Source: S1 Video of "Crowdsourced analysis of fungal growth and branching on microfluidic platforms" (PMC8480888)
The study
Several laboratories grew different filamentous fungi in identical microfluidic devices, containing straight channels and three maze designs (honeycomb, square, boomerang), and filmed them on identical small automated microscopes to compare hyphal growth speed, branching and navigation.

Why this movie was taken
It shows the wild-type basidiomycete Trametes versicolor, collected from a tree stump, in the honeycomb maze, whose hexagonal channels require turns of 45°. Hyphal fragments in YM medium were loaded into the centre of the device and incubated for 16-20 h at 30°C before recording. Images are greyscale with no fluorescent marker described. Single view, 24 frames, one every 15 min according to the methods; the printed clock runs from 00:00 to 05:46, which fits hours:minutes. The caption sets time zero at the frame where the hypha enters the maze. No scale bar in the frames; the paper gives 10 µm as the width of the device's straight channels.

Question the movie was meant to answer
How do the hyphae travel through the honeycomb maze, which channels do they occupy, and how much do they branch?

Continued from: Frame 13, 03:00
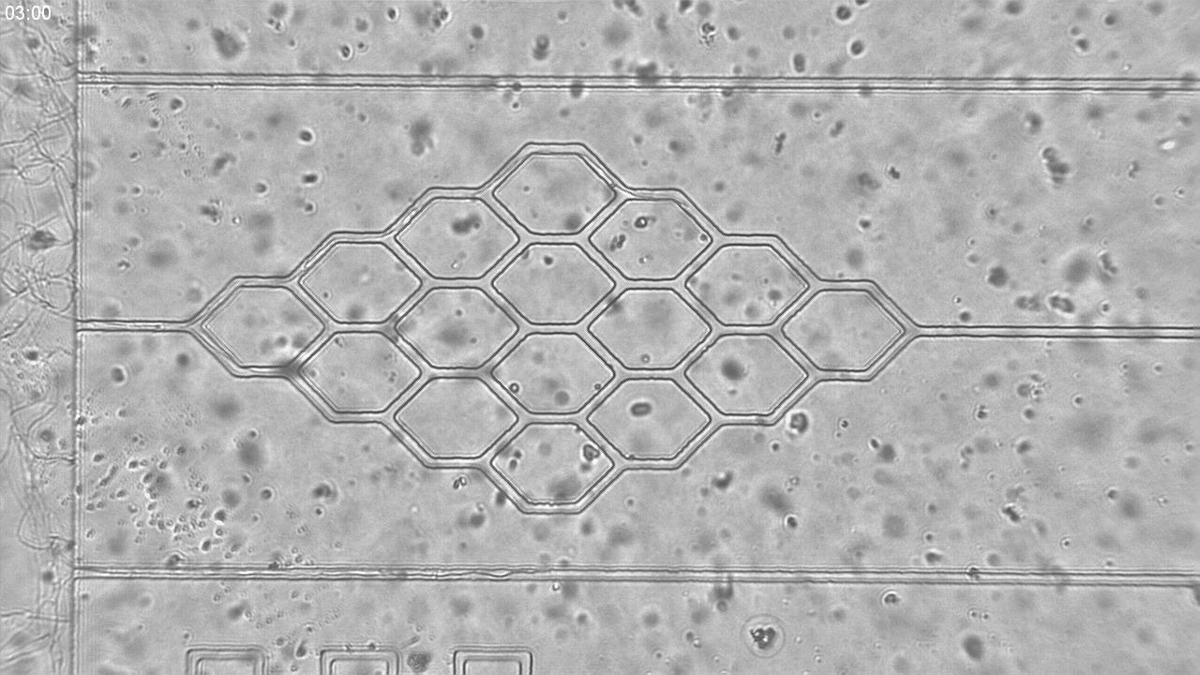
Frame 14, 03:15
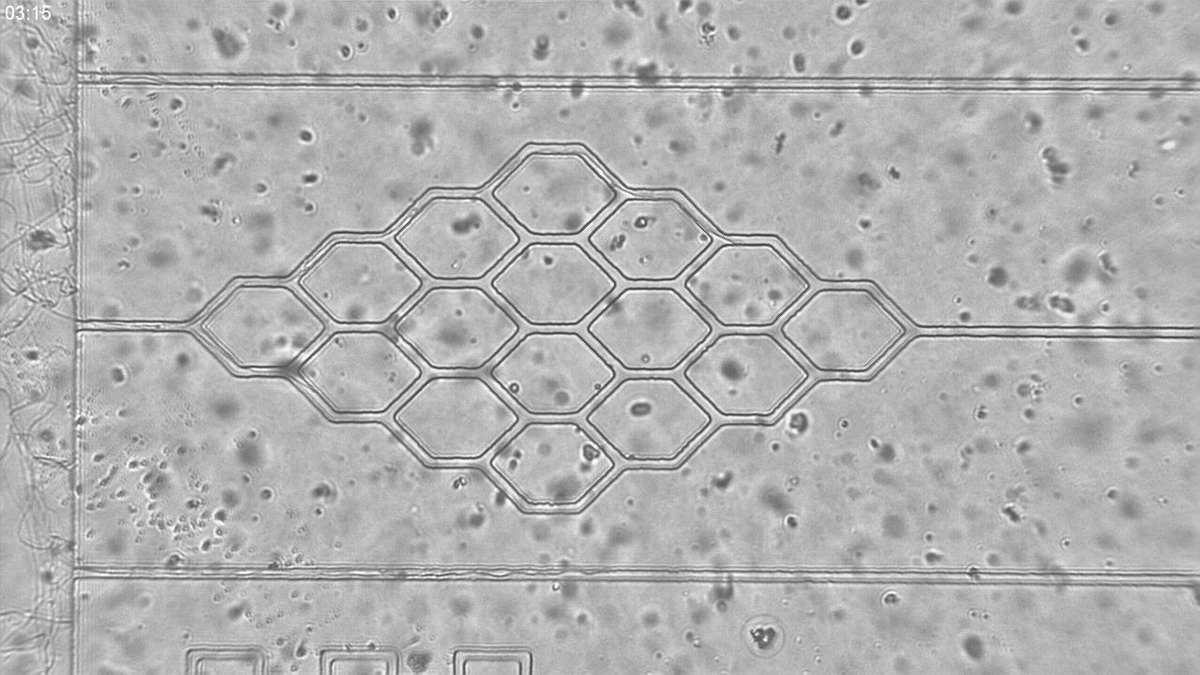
The second hypha has passed the junction at the end of the first hexagon's bottom segment and turned into the outward, downward arm. Its tip now lies about two channel widths inside that arm, a gain of roughly four channel widths in 15 min, or 2.6 µm/min on the 10 µm assumption. Any slowing at the junction was therefore brief.

This choice mirrors the leader's: after running along the segment, the apex resumes the slant of its first arm and follows the maze's outer edge. It is modest independent support for directional memory, where the Spitzenkörper restores a tip's earlier heading, and wall contact at the junction could contribute. I see no line in the upward arm, so again a turn without a visible branch.

The leader has descended the outer arm and entered the next outer segment, about seven channel widths in 15 min, or 4.8 µm/min. It grows nearly twice as fast as its branch. In the straight channels, the new upper hypha advances at about 3 µm/min and the lower one at about 4 µm/min. In the chamber, hyphae by the wall have again bent and rearranged, with more meeting it just above the maze entrance.

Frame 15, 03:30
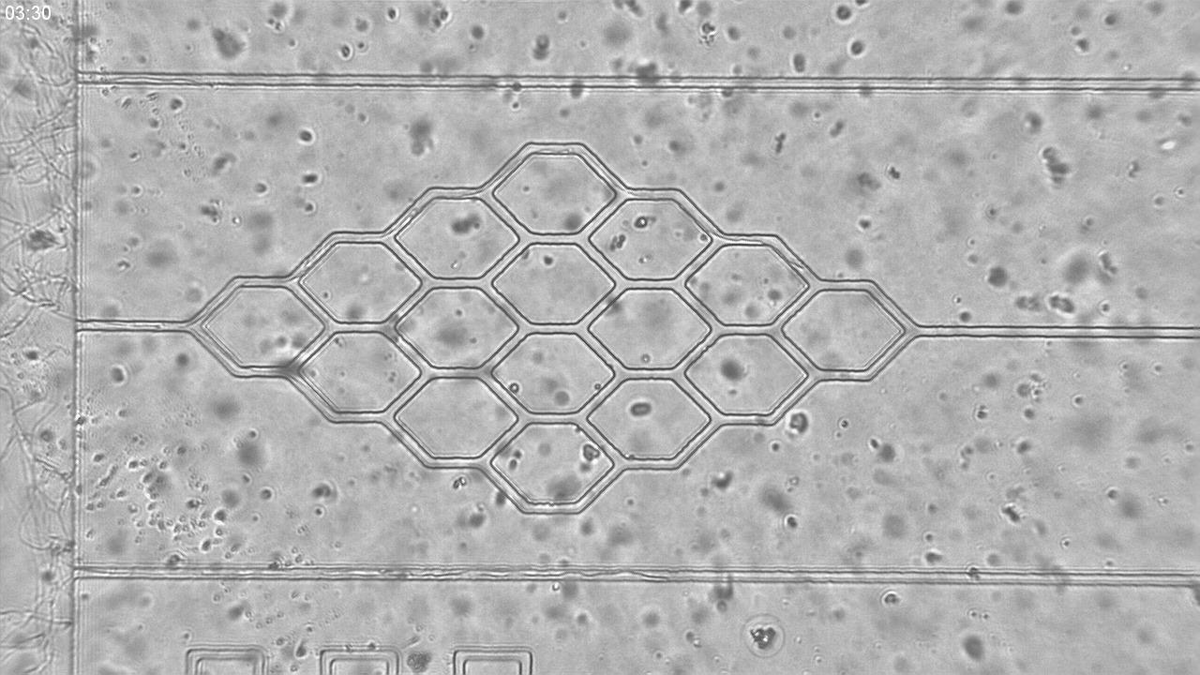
The leader keeps extending along the upper outer edge and is now in the descending arm that leads to the last hexagon. It has covered about 35 channel widths since 02:15, or 4.7 µm/min on the 10 µm assumption. Repeated shallow bends have then not exhausted delivery of wall material to its apex.

This stretch says little about directional memory. On the converging side, staying on the edge needs only a shallow turn, whereas the other arm would require a sharp turn backward.

The second hypha has grown to the end of its outward arm, about three channel widths in 15 min, or 2 µm/min, so it remains the slower of the two. A difference in vesicle supply between a main tip and its branch would explain this, but so would the different route or the branch's smaller length, and unlabelled images cannot separate them. I see no new branch in the maze. In the chamber, hyphae by the wall have shifted and cross more densely, probably through growth and bending together.

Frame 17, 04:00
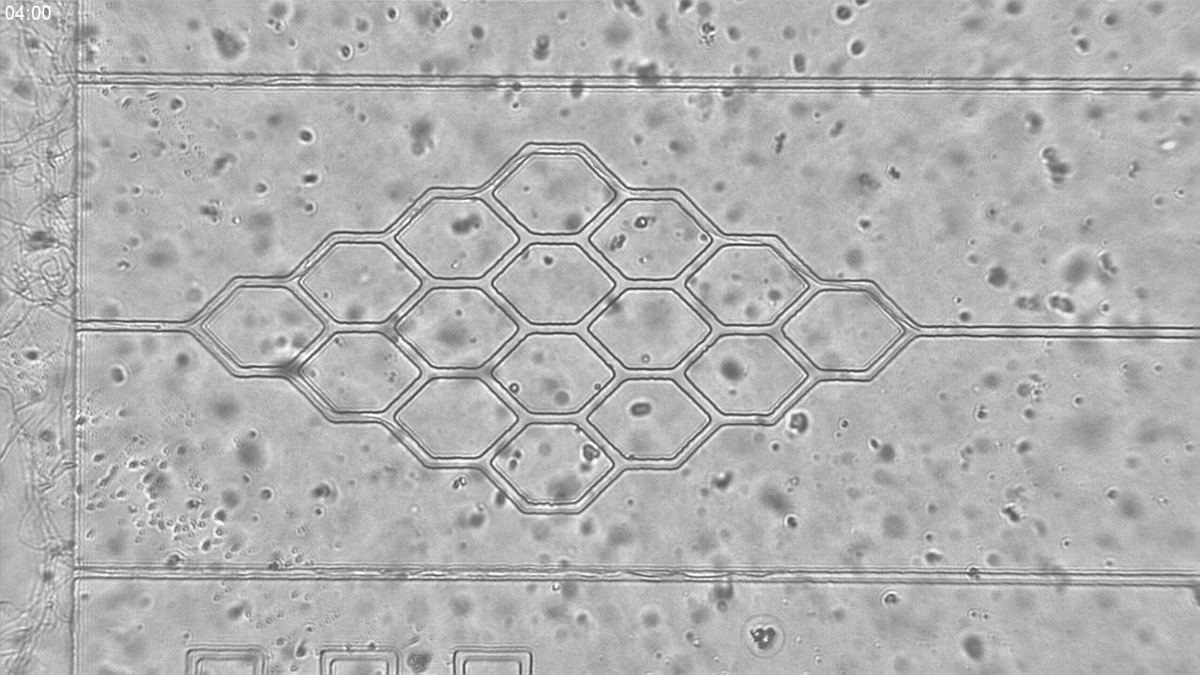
The leader has crossed the maze. Its tip has rounded the last hexagon's outer edge and now sits at the mouth of the exit channel, about 15 channel widths on from 03:30, or close to 5 µm/min on the 10 µm assumption. From entrance to exit mouth it took four hours and never visibly stalled, although each bend forced a turn.

The second hypha has rounded the next bend, crossed the following segment and again taken the outward, downward arm at the junction. Its gain is about eight channel widths in 30 min, near 2.8 µm/min. This is its second outward choice at an equal fork after its own first arm; with the leader's three, all five such choices have restored the tip's first heading. That is unlikely for unbiased tips, about one time in 32, though contact with the walls may do the steering.

In the straight channels, the lower hypha has gained about 12 channel widths, some 4 µm/min, and the upper one about ten. Just above the maze entrance, hyphae have bent into a tight tangle of loops against the chamber wall. Tips that keep adding wall while blocked must turn or make the flexible tube behind them buckle, so the loops probably record both.

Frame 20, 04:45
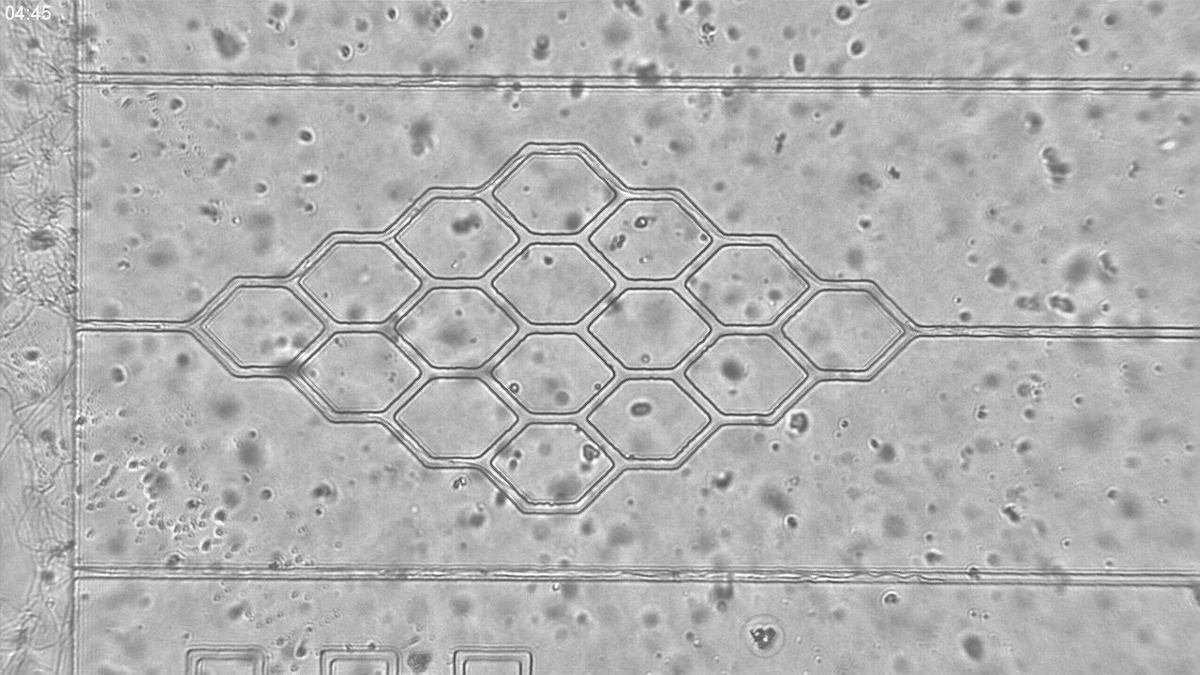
The fungus has left the maze by its exit while starting to fill its interior. The leader's tip was well inside the exit channel by 04:15 and has now grown about 22 channel widths along it, near 5 µm/min on the 10 µm assumption.

Behind it, the leader's older wall has put out a lateral branch just beyond the fourth junction, below the top hexagon. It curves back around the dividing corner into the downward arm that the leader bypassed more than two hours ago, and is about four channel widths long. It joins the leader visibly, so this is a branch and not a follower, set up far behind the apex. Unlike the first-fork branch, which appeared within 15 min of the leader's passage, it arose after a long delay.

The second hypha has taken the outward, downward arm at its third equal fork and is descending beside the lowest hexagon, at a steady 2.8 µm/min. Six of six such choices by the two tips have now restored their first heading.

In the straight channels, the lower hypha has gained about 17 channel widths and the upper one about 16, both near 4 µm/min. Loops above the maze entrance have tightened, consistent with continued wall addition against the barrier.

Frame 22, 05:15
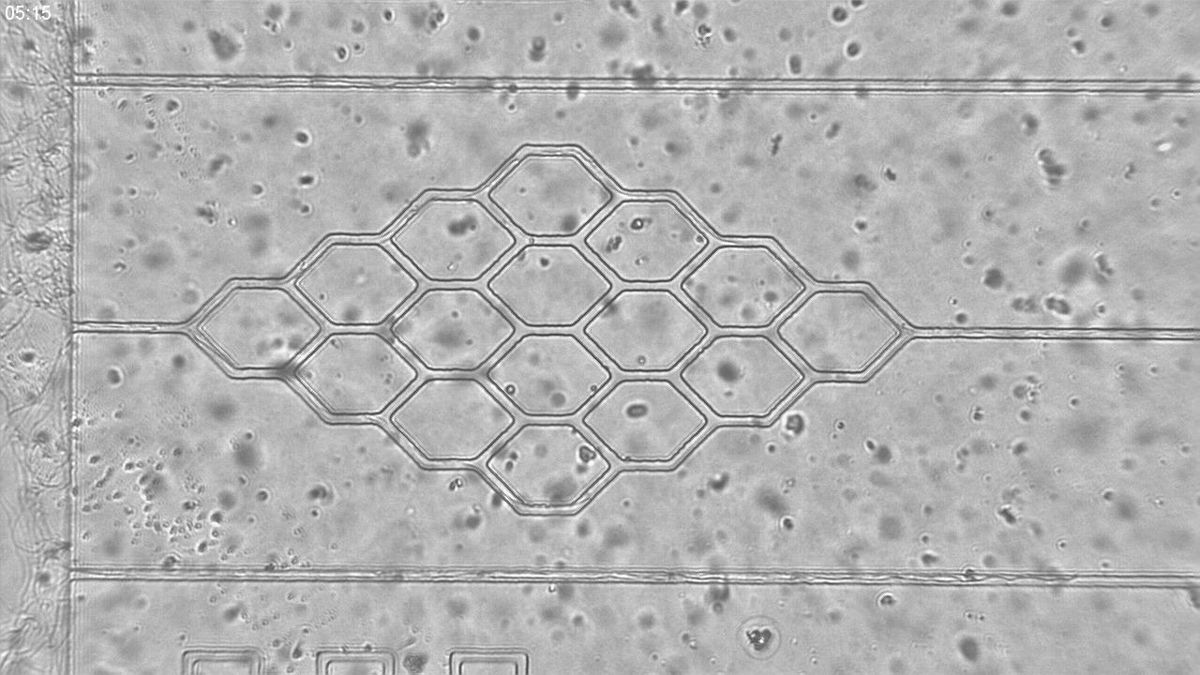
The mycelium is extending on three fronts in the maze. The leader has grown on along the exit channel and out of view by 05:00. The second hypha has rounded the lowest hexagon's bottom segment, and its tip is at the start of the ascending arm. That is about nine channel widths in 30 min, near 3 µm/min on the 10 µm assumption, so it has passed the low point without a stall.

The interior branch has grown down its arm and just entered the segment below the top hexagon, where its end appears as a compact rounded body. Most of its gain of three to four channel widths came before 05:00; it has since slowed. The tip may be turning at the junction or seen end-on, and a swollen, halted apex is also possible. It leans toward the onward segment and not toward the sharp turn back.

The straight-channel hyphae now differ: the lower one has gained about 15 channel widths, close to 5 µm/min, while the upper one has not advanced since 04:45 and has stalled in an open channel. Confinement alone therefore does not explain stopping. Above the entrance, loops against the chamber wall have multiplied, probably as blocked hyphae keep elongating and buckling.

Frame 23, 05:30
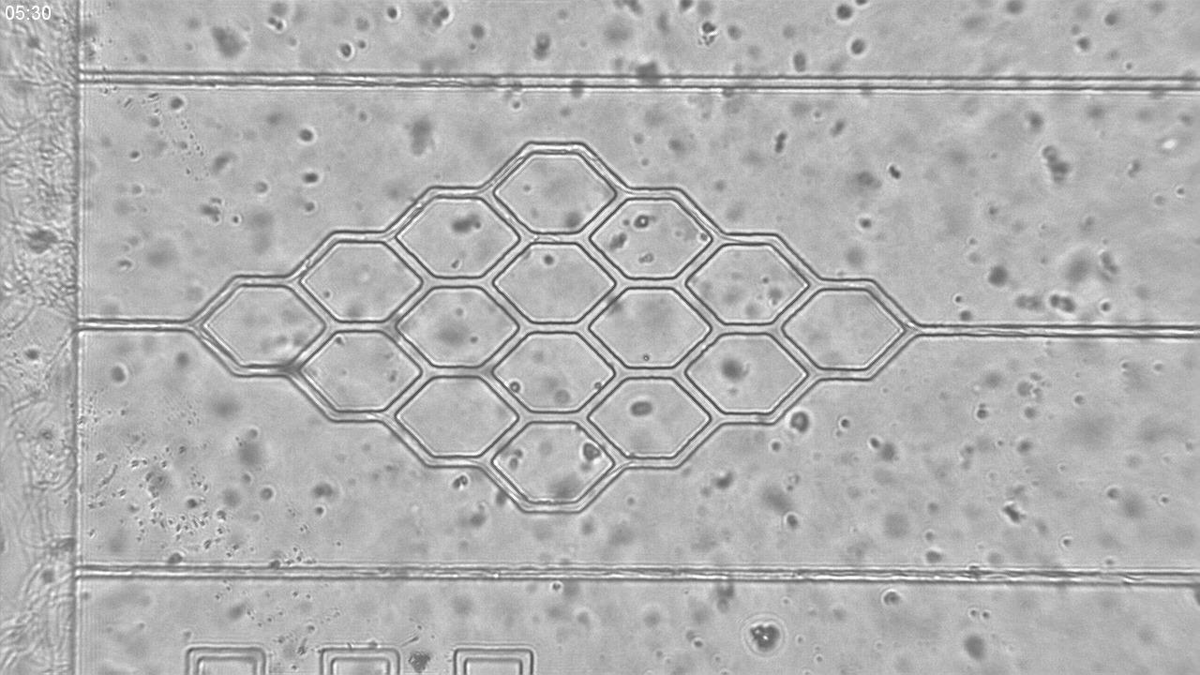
The second hypha is still growing by tip extension along the maze's lower outer edge, and it has now climbed onto the converging side. It slants up the ascending arm beyond the lowest hexagon and its tip has just passed the next junction, a gain of between five and six channel widths in 15 min, or nearly 4 µm/min on the 10 µm assumption.

Since 02:45 this hypha has covered very roughly 45 channel widths, averaging near 3 µm/min, so repeated bends have not choked delivery of wall material to its tip. Like the leader, it cuts toward the inner corner at the junction. Staying outward here is weak evidence for directional memory, because the alternative arm turns sharply back.

The interior branch is growing again. A thin line now runs from the place where its rounded end lay at 05:15 to about the middle of the segment below the top hexagon, some two channel widths on. The rounded body was therefore not a permanently arrested tip, and the fungus now holds an inner channel as well as both outer edges. The focus has shifted since 05:15, so fine changes in older hyphae cannot be compared.

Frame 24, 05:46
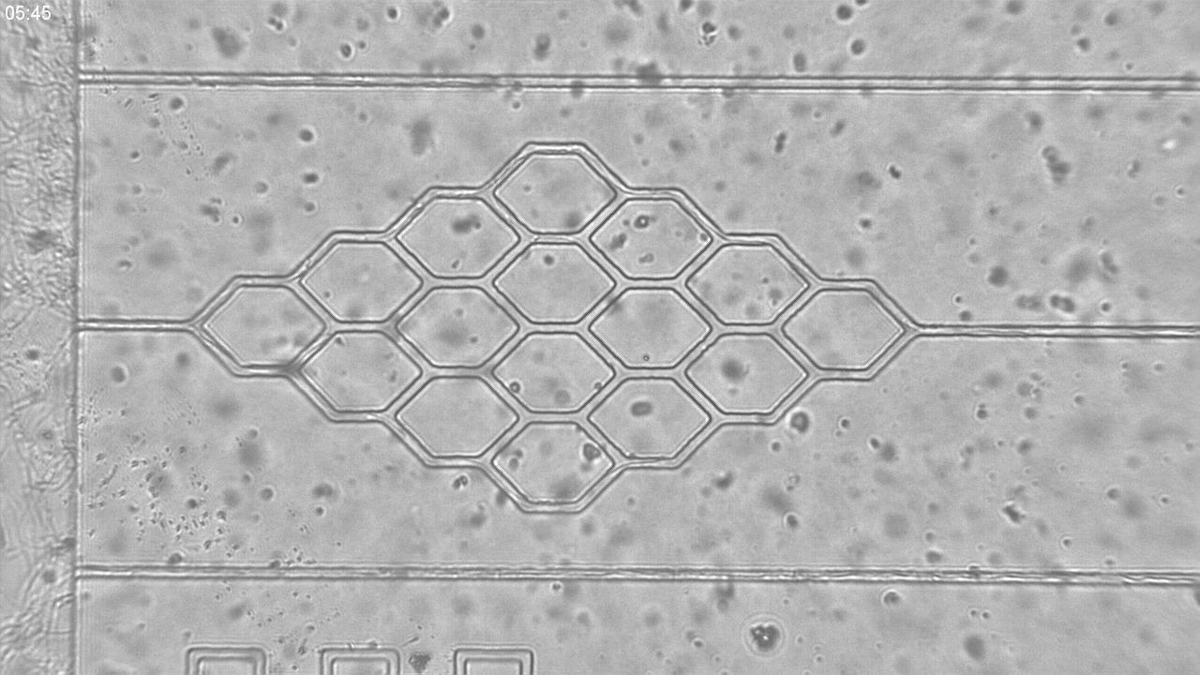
Branches are now carrying the fungus into the maze's interior at two places. At the junction after the first hexagon's bottom segment, a new line about five channel widths long lies in the upward arm, which looked empty at 05:30. The second hypha took the downward arm more than two hours ago, so this is probably a lateral branch from its older wall, where a new vesicle cluster has set up another tip. The dark patch hides the origin, and one frame cannot settle it.

The interior branch from the leader has crossed the segment below the top hexagon and turned into the downward arm at its end, about four channel widths on, or 2.6 µm/min on the 10 µm assumption. The upward arm was equally open, so it too has restored the heading of its own first arm. The second hypha has grown along the next outer segment, about five channel widths in 16 min, and still keeps to the edge.

Over the movie, the main tips followed opposite outer edges and one left through the exit, while branches started filling the inside only in the last hour or so. Seven of seven choices at equal forks restored the tip's earlier heading. That fits directional memory, but with three related tips in one device, wall contact or channel geometry could give the same pattern.

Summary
*Trametes versicolor* explores by tip growth: vesicles deliver wall material to each apex, turgor drives extension, and the older wall stiffens behind. At 00:00 one hypha from the loading chamber reached the maze entrance. It crossed the entry channel at about 3 µm/min (if channels are 10 µm wide), took the upper arm of the first fork by 00:45, then sped up to 4-5 µm/min. It kept to the upper outer edge, rounded the top hexagon by 02:30-02:45, reached the exit mouth at 04:00 and had left the view along the exit channel by 05:00. A second tip, probably a branch, appeared in the first fork's lower arm at 01:00. It stalled against the outer wall at the bend from 01:45 to 02:30, then followed the lower outer edge at about 3 µm/min and was on the converging side by 05:30. By 04:45 the leader's older wall had put out a lateral branch into the interior. Meanwhile, hyphae entered the lower straight channel (01:00) and the upper one (03:00, stalled from 04:45), while the chamber mycelium became denser and looped against its wall, probably because blocked tips kept elongating and buckling the flexible tubes behind them.

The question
The movie answers this well for one device. Hyphae travel along the upper outer edge (00:45-04:00, then the exit channel) and the lower outer edge (01:00-05:46). They cross obliquely between walls, cut close to inner corners and usually turn without splitting. Inner channels stay empty until about 04:45, when a branch from the leader enters below the top hexagon and advances through one inner segment into the next arm by 05:46. Branching is sparse: one probable branch at the first fork (01:00), one clear lateral branch (by 04:45), and one probable interior branch near the first hexagon seen only at 05:46. Branches hidden behind hyphae or walls could be missed, so these are minimum counts, and one device cannot establish a preference.

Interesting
1. At every equal fork after its first arm, each tip resumed that arm's heading: three times for the leader, three for the lower hypha and once for the interior branch. In Neurospora, the Spitzenkörper preserves a tip's heading after contact at acute angles (PMC6613077), which could act here; wall contact or geometry could also explain it. Confidence: moderate to high for the pattern, low for the mechanism. Test: score many tips at symmetric forks, with the Spitzenkörper labelled and microtubules disrupted.

2. Branches followed the leader at very different delays: within 15 min at the first fork, but more than two hours at the fourth junction. The early branch then halted for about 45 min while bowed against the outer wall, and restarted once it had swung across the channel. Its pause may be mechanical, not a shortage of vesicles. Confidence: high for the timing, low for the cause. Test: higher-magnification imaging of forks, with labelled vesicles and septa.

3. The leader grew faster after its first hour and its branch remained slower, although both met the same bends. Supply from the cells behind the tip could set this, as subapical cells support rapid extension in Trichoderma (PMC12069525). Confidence: moderate for the speeds, low for the cause. Test: sever the leader at set distances behind the apex and measure both tips.

